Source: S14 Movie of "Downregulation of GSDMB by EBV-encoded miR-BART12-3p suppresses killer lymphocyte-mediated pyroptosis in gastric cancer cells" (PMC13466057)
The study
The authors co-culture human gastric cancer cells with NK cells or cytotoxic T cells, film the encounters, and test what an EBV-encoded microRNA, miR-BART12-3p, does to the cancer cells' response.

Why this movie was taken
SNU719, a patient-derived, naturally EBV-positive gastric cancer line, was transfected with a miR-BART12-3p inhibitor and then co-cultured with NK-92MI cells; S13 Movie is the matching negative-control inhibitor. Cancer cells were pre-stained with calcein AM (green; a dye kept inside live cells with intact membranes). NK cells are unstained and seen only in the grey transmitted-light image. First-frame labels point to one NK cell (white arrow) and to SNU719 cells (green arrow, "SNU719-B12-3p inhibitor"). Single panel, green overlaid on grey. About four NK cells were added per cancer cell. Methods state one image every 5 min; the printed clock runs from about 20 s to 3 h 40 min. Scale bar 25 µm.

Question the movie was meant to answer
What happens to the shape and green signal of inhibitor-treated SNU719 cells in the presence of NK cells, and when?

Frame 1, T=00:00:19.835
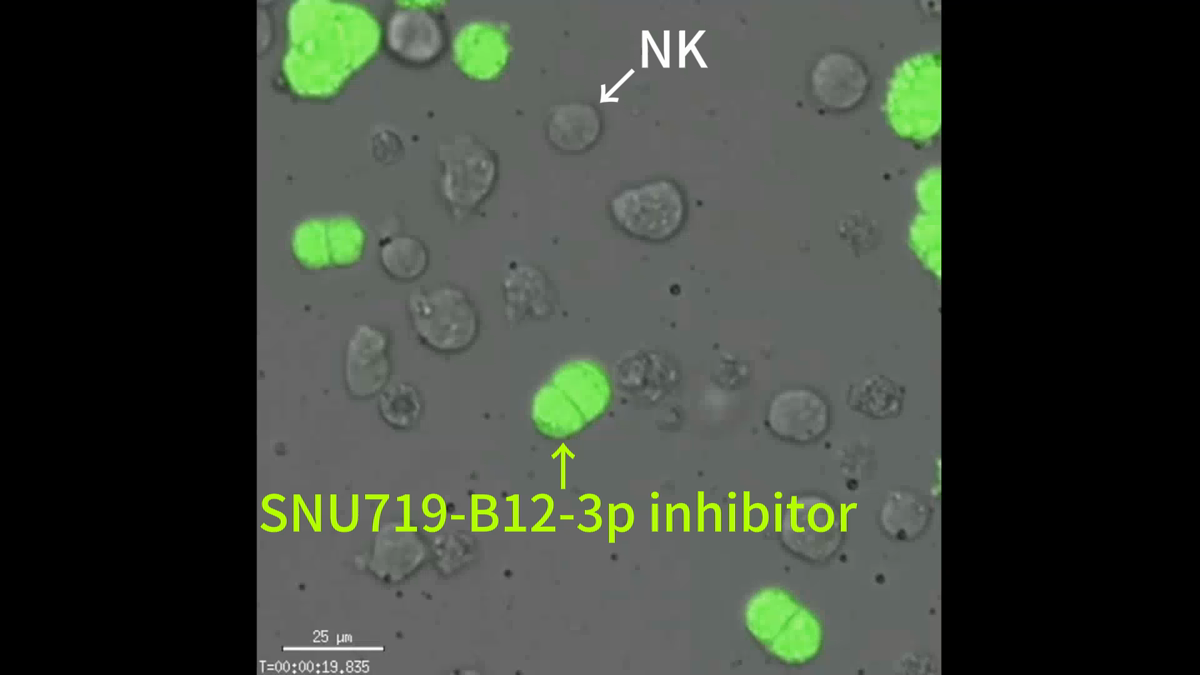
NK cells kill by contact: they crawl, adhere to a target, and if activating signals outweigh inhibitory ones, they polarise and secrete perforin and granzymes into the synapse. Known outcomes in other systems include apoptosis, with shrinkage, blebbing and late dye loss, and lytic death such as gasdermin-driven pyroptosis, with swelling and early leakage. Calcein helps tell these apart, because esterases in live cells trap it and it escapes once the plasma membrane is breached. Here the EBV microRNA miR-BART12-3p has been inhibited in SNU719 cells, so the movie asks how these cancer cells respond to NK cells without its full activity; attributing any effect to the inhibitor needs the matching control.

At about 20 s the targets are largely intact. SNU719 cells retain strong calcein, and several sit as tightly apposed doublets with smooth outer contours and a clear boundary between partners, either adherent neighbours or recently divided sisters. A few near the edges are already knobbly, so surface blebbing may predate NK attack. Unstained cells, presumably mostly NK-92MI, range from round to elongated or tapered, suggesting that some are motile. Most are not touching a target, although a few lie close. Grainy, shrunken unstained bodies, one beside the central doublet, are probably dying or dead cells of uncertain origin.

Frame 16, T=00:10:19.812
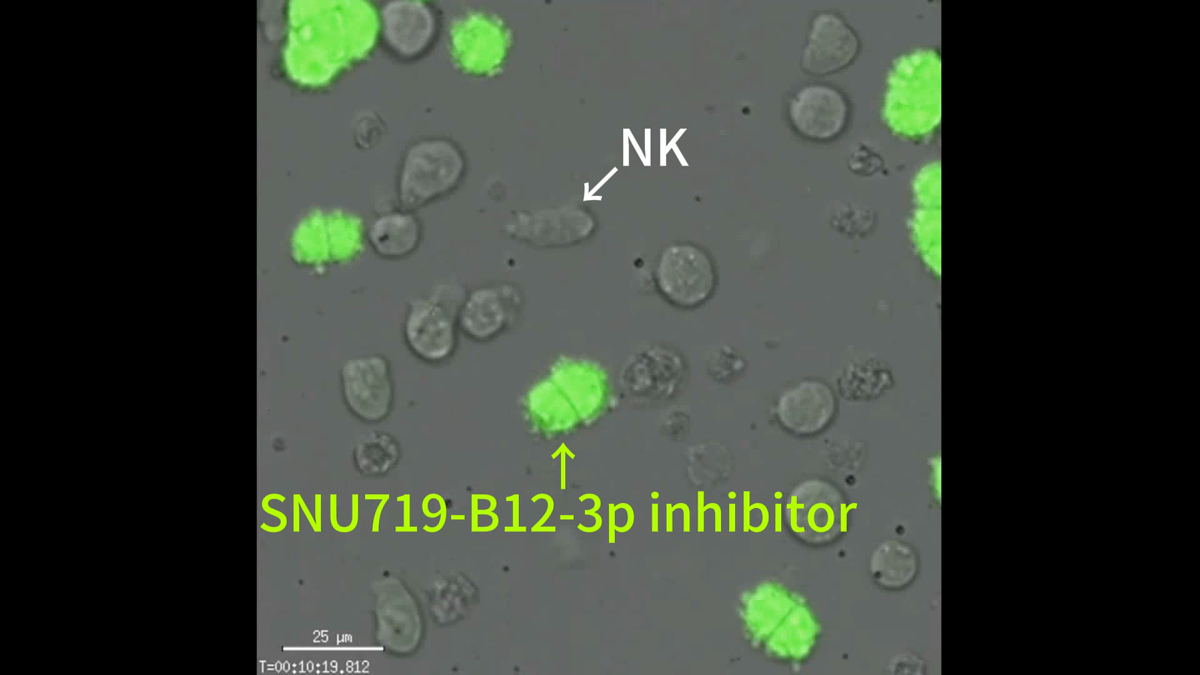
The SNU719 cells are remodelling their surfaces while their membranes still hold calcein. By about 5 min the labelled doublet has lost its smooth contour, and by 10 min all three visible doublets and the nearby single cell bristle with small calcein-filled knobs. These are probably blebs, where actomyosin pressure pushes membrane off a weakened cortex, although short adhesive protrusions are possible. Their signal remains strong and their size changes little, so there is no sign of gross rupture or lytic swelling; modest dye loss could be hidden by display saturation.

The change spreads across cells with no visible NK contact, which argues against individual synaptic hits as its sole cause. Settling, handling or imaging stress, or soluble factors could contribute.

Meanwhile the labelled NK cell elongates and travels about 25 µm to lie nearer the central doublet, without touching it. One grainy unstained body above that doublet seems to round up and shift, so if it is the same cell, my reading of such bodies as dying was too broad.

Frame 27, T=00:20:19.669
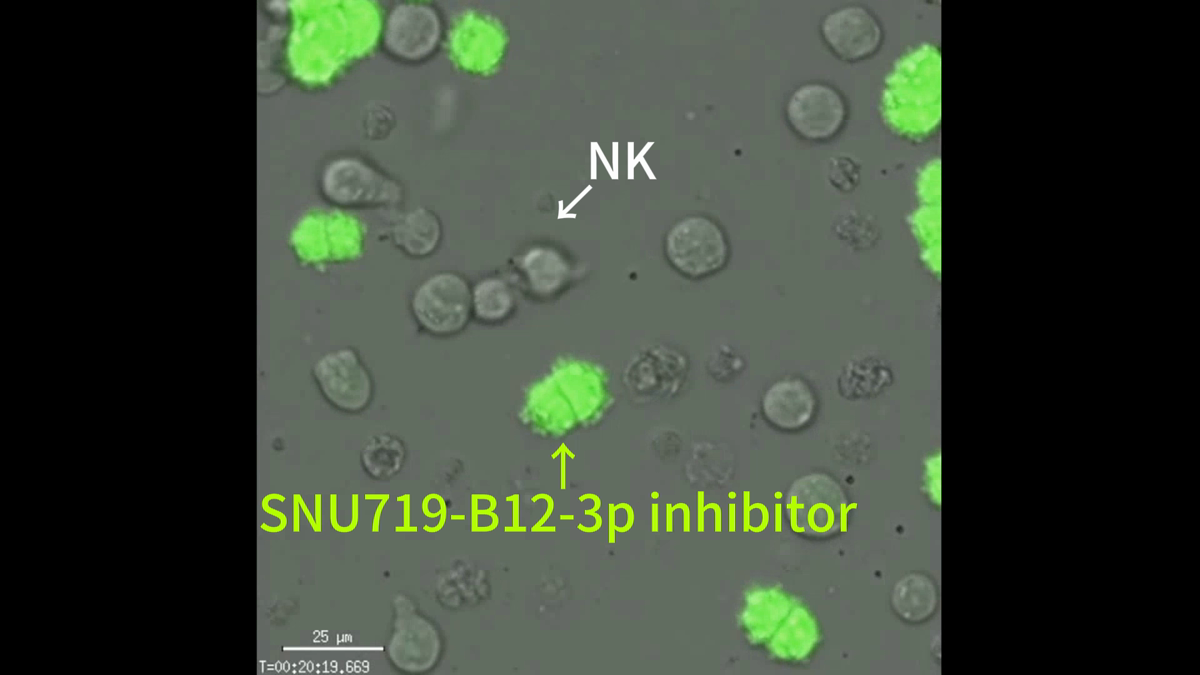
The NK cells are still searching and touching one another, and the SNU719 cells, though knobbly, keep their membranes sealed. The labelled NK cell shortens from its elongated crawling form by 15 min. By 20 min it is rounded with thin processes, one side close to or touching a smaller unstained cell in a short chain. It is nearer the central doublet but still roughly 15 µm short of it. Such NK–NK contacts are common in cultured NK lines and need not mean killing.

The closest approach is at the doublet on its far left. The round neighbour tapers toward that doublet and touches, or nearly touches, its end at 15 min, then draws away by 20 min, still extending fine processes toward it. Meanwhile one tapered NK cell moves about 18 µm, mostly after 15 min, to lie just above the doublet with a trailing tail. The round cell's probe is over within 5 minutes and the tapered cell has only just arrived, so neither forms a clear, lasting conjugate.

All the doublets keep strong calcein, size and internal boundaries, so the persistent surface projections are not yet lysis. The faint diffuse background rise at 20 min has no visible cell source and may be an imaging change.

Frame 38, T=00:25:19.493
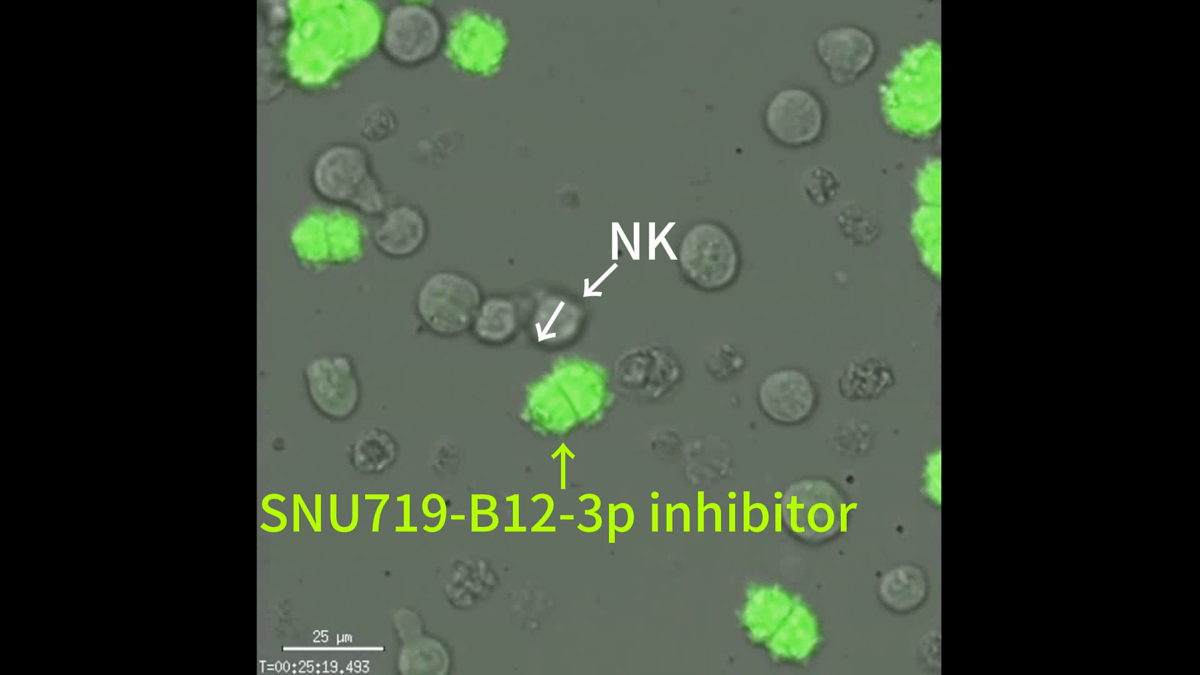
The labelled NK cell has closed on its target and is now at the threshold of contact. It travels about 12 µm in 5 minutes, reaching the upper edge of the central SNU719 doublet with only a micrometre or two between them. Nearby loose bodies shift far less and in differing directions, so this is probably active crawling rather than drift. The process on its outer side is gone and its body is rounder, but a faint process still faces its smaller neighbour. That neighbour shifts the same way by about 5 µm, perhaps because the two remain attached.

Tight adhesion and synapse formation may come next, but neither is visible yet: the NK cell has not flattened against the target, and the doublet keeps its strong calcein, knobs and internal boundary.

At the far-left doublet, the round cell that had drawn away returns about 4 µm and now meets the tapered cell's tail. That earlier retreat was therefore temporary, and this target too shows no dye loss.

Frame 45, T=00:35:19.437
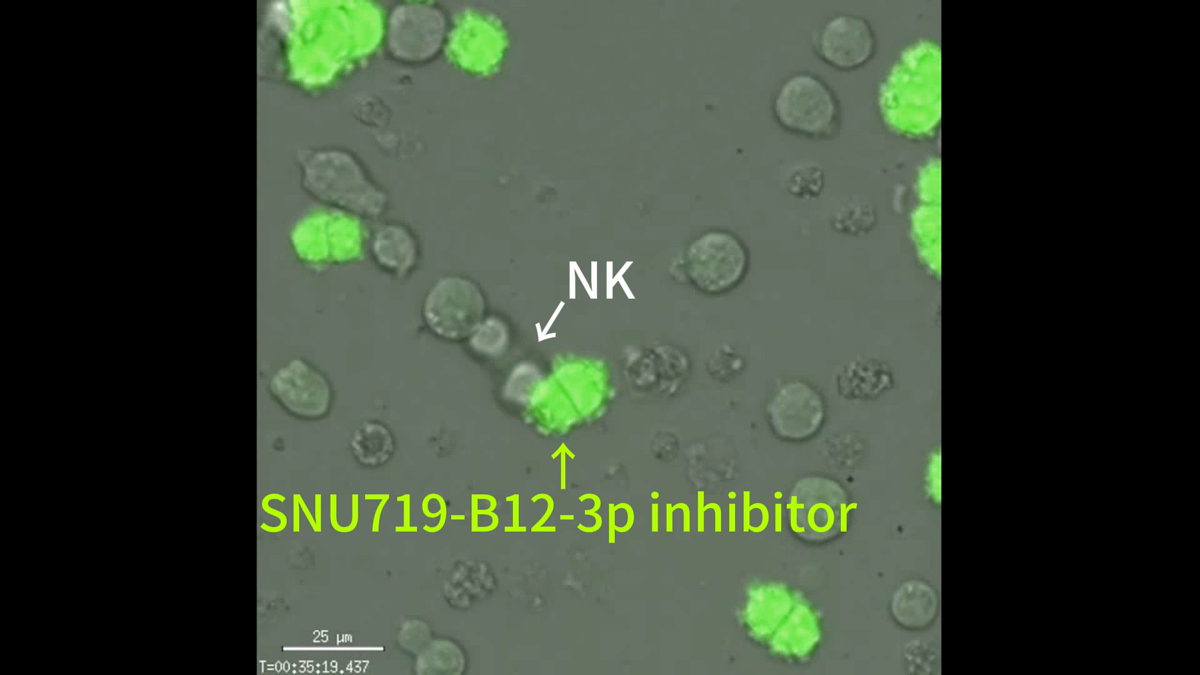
The labelled NK cell has moved from search to engagement, forming the first apparent conjugate with the central SNU719 doublet. It covers about 15 µm by 30 min, rounding the doublet's upper edge to reach one partner's shoulder, then shifts only a few micrometres by 35 min. There its oval body broadens, becomes angular and overlaps that partner. Fast travel followed by arrest and spreading fits integrin-mediated adhesion and early synapse formation, although granule polarisation and secretion cannot be seen here. The NK cell's blurred, haloed outline suggests it lies partly at another height, so calcein signal within its outline is more likely overlap than dye transfer.

Both doublet partners keep strong calcein, their knobs, size and internal boundary, so any lethal hit has not yet breached the membrane. Because the knobs predate this contact, they cannot be its result.

At the far-left doublet, the tapered cell reshapes along its upper edge while the round cell retreats, then returns close to its side; this target also remains sealed.

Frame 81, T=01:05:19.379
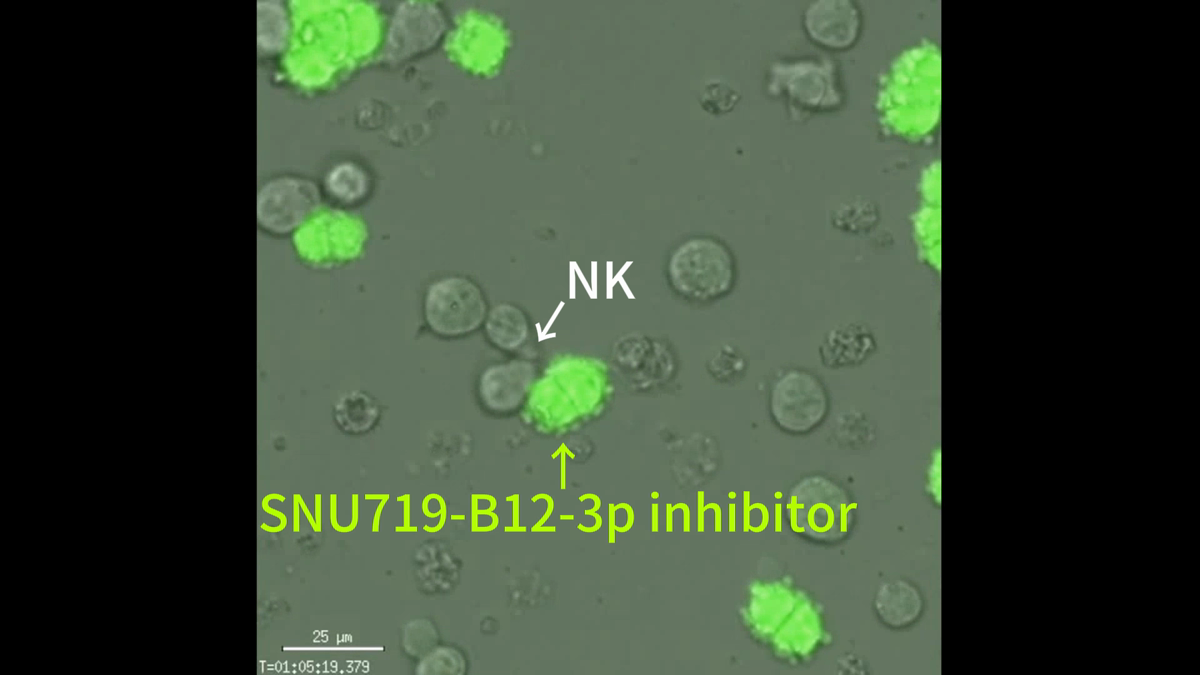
The central conjugate holds for 30 minutes without breaching its target. The labelled NK cell stays against the same SNU719 partner, but by 60–65 min it has rounded and settled beside it in sharper focus. No calcein appears in its exposed body, supporting my view that the earlier signal was overlap. Its smaller neighbour extends a process toward the contact from 40 min, perhaps probing the same target.

At the far-left doublet, the round cell goes beyond its brief earlier probe: it spreads against one end at 40 min, moves onto the upper edge by 45 min, and repeatedly reshapes there before separating slightly by 65 min. The tapered cell rounds up and stays attached, so this target is engaged by two presumed NK cells.

Both doublets keep strong calcein, knobs and size; the central one's internal boundary is fainter, possibly from closer apposition or focus. Contact has therefore not produced visible lysis. Inhibitory signalling, insufficient secretion, membrane repair or a delayed, still-sealed death programme could explain this.

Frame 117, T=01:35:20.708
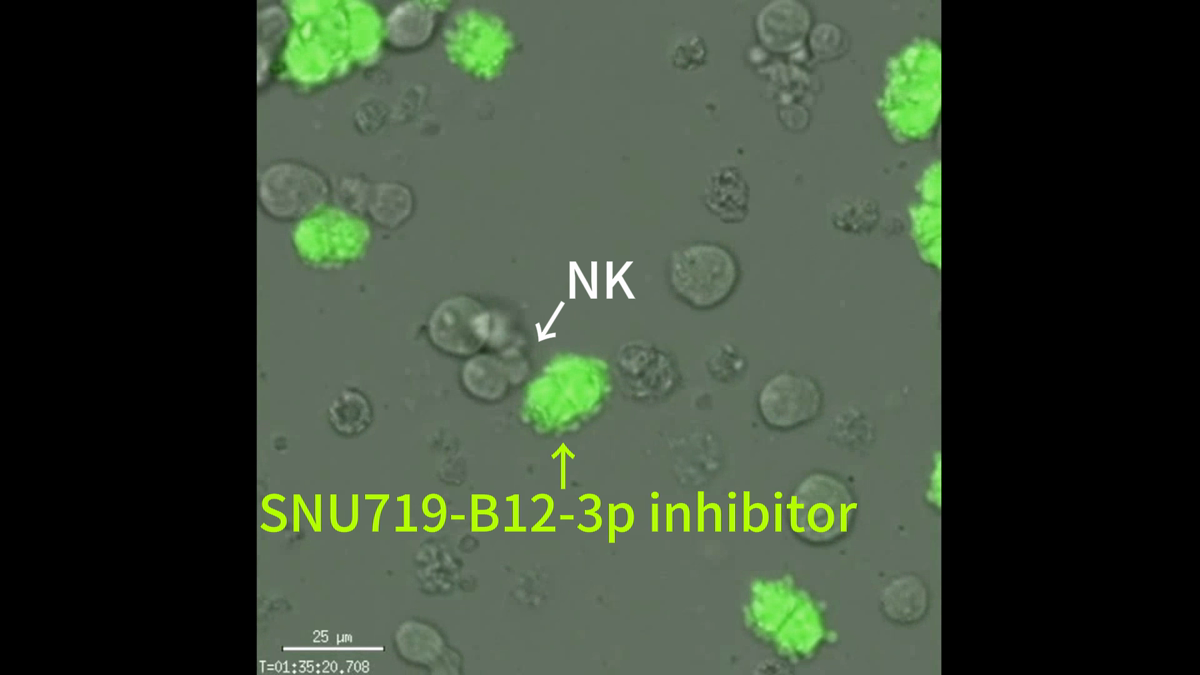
The central conjugate is loosening without having lysed its target. The labelled NK cell stays against the SNU719 doublet until about 85 min, then draws its body some 5 µm away, leaving a small lobe facing the doublet. Its smaller neighbour elongates and climbs partly over the larger unstained cell. At the far-left doublet, the round cell backs off by 70 min but keeps a ruffled process pointing back, while the tapered cell retains a narrow contact.

All visible SNU719 doublets keep strong calcein, knobs and size, so their membranes remain sealed. Detachment could mean failed activation, or a hit delivered before visible death; these frames cannot separate the two.

The clearest collapse is in an unstained cell near the upper right. It ruffles until 85 min, then breaks up into grainy material and rounded lobes by 95 min, resembling apoptotic blebbing. It is probably a dying NK-92MI cell, although its identity is unconfirmed and extreme membrane activity remains possible.

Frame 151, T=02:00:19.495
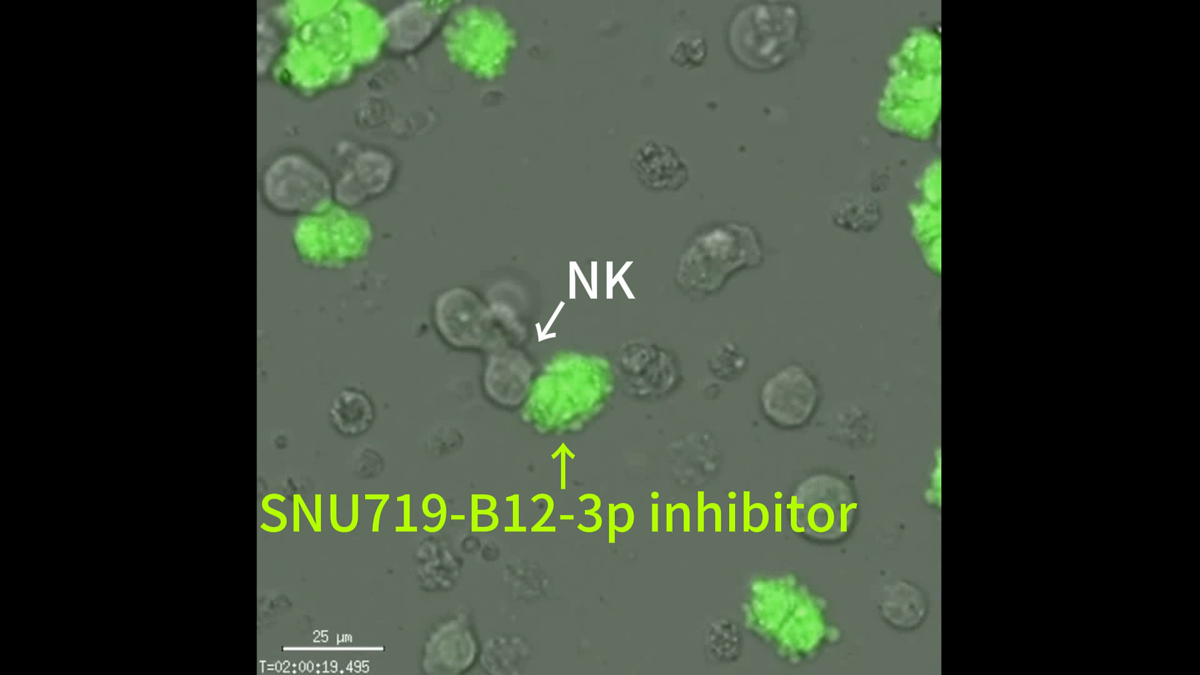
The labelled NK cell re-engages its target, so the loosening at 95 min was a pause rather than final detachment. By 100 min its body is back beside the central SNU719 doublet, and by 120 min it is pressed along the doublet's flank, consistent with renewed adhesion. At the far-left doublet, the rounded formerly tapered cell stays attached, while the ruffled neighbour moves back in from 115 min. Another unstained cell right of centre changes from round to angular and ruffled after 110 min, probably becoming motile.

The SNU719 doublets keep bright calcein, but their knobs begin to coarsen: a distinct round bleb of about 3–4 µm stands out on the lower-right doublet by 110–120 min. Even repeated contact has therefore not caused visible lysis, though a sealed, delayed death programme remains possible.

The unstained cell that broke up near the upper right is no longer separable from its round neighbour. Its fragments lie against that neighbour at 95 min, and by 105 min one larger, vacuole-filled cell and a small round body remain; the large cell then reaches about 17 µm, against about 13 µm for the neighbour before. The neighbour probably took up or merged with the debris, which fits apoptotic break-up, but swelling of the damaged cell itself could look similar.

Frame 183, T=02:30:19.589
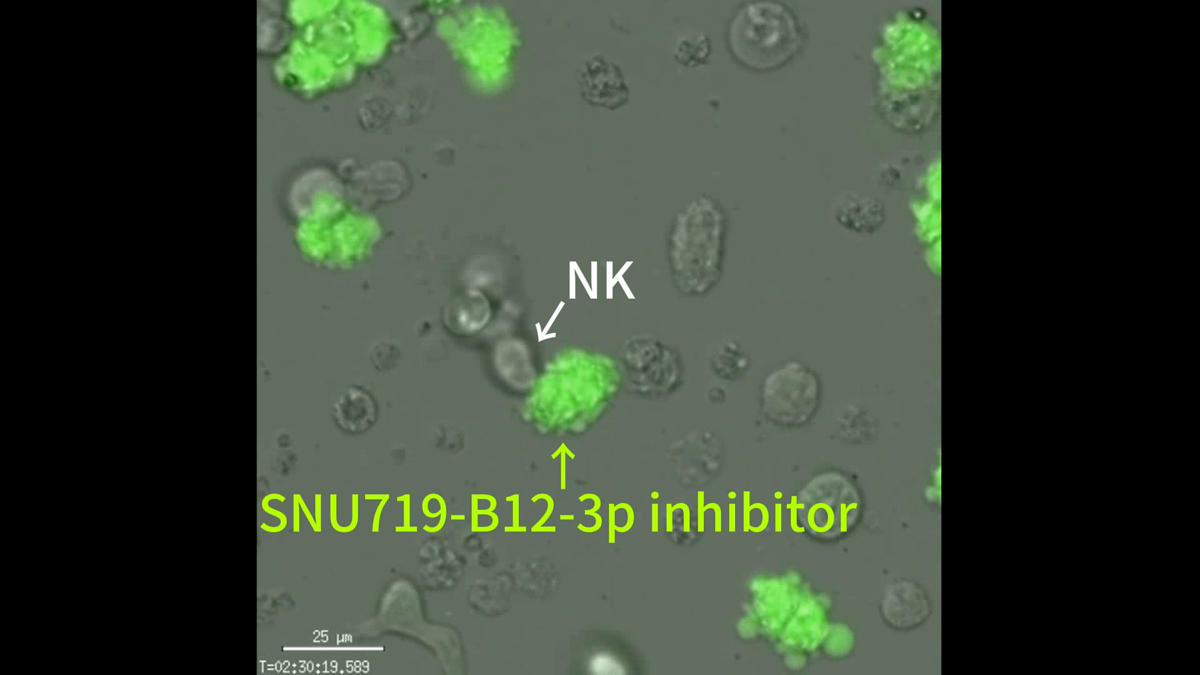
The first clear cancer-cell lysis arrives, and it is ballooning and leaky. In the upper-right SNU719 doublet, the lower partner swells out large, smooth, calcein-filled lobes by 2 h 15 min. They enlarge and pale by 2 h 20 min; by 2 h 25 min most of that partner's calcein is gone, and at 2 h 30 min it is a grainy, almost calcein-free ghost beside its still-bright sister. Ballooning followed by dye loss within 10–15 minutes means the membrane has failed. This fits pyroptosis, but perforin damage or secondary necrosis could look similar, and a killer cell may lie beyond the frame edge.

Other SNU719 cells start down the same path while still holding calcein. The far-left doublet pushes a calcein-filled lobe across its attached presumed NK cell from about 2 h 10 min, the single upper-left cell bulges from 2 h 25 min, and one bleb on the lower-right doublet grows to roughly 7 µm with no NK contact visible. The ghost suggests that some grainy unstained bodies are SNU719 remains.

The central doublet stays sealed despite its attached, narrowing NK cell, so visible contact and lysis remain uncoupled. Right of centre, the ruffled cell elongates and turns with little net travel.

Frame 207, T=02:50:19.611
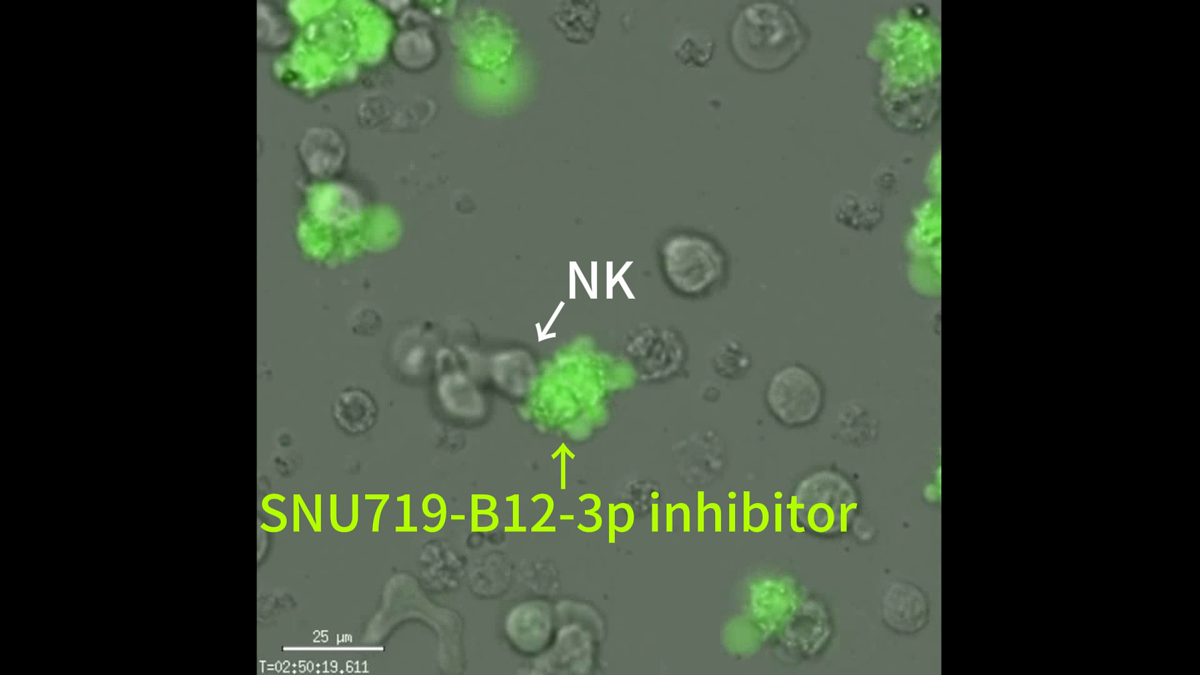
Ballooning death is now spreading through the SNU719 population, including targets held by NK cells. The lower-right doublet follows the course seen in the first lysis: its large bleb swells to about 12 µm and pales by 2 h 40 min as the adjoining partner loses calcein, then is barely detectable by 2 h 45 min, leaving a grainy ghost. Its sister stays bright but carries a growing balloon, so neighbours fail separately.

At the far-left doublet, a new balloon grows from 2 h 35 min to about 10 µm, and the lobe overlapping the attached presumed NK cell enlarges too; it is continuous with the cancer cell, so this need not be dye transfer. The central target, long in contact with the labelled NK cell, sprouts smooth lobes from 2 h 45 min, while other cells at the upper left and right edge also bulge. These cells have not visibly lysed.

Probably, membrane pores admit ions and water, so cells swell before the membrane finally fails, as in gasdermin-driven pyroptosis (PMC12547243), though perforin or secondary necrosis remains possible. Earlier contact may have had delayed effects, but the lower-right rupture occurs without visible NK contact.

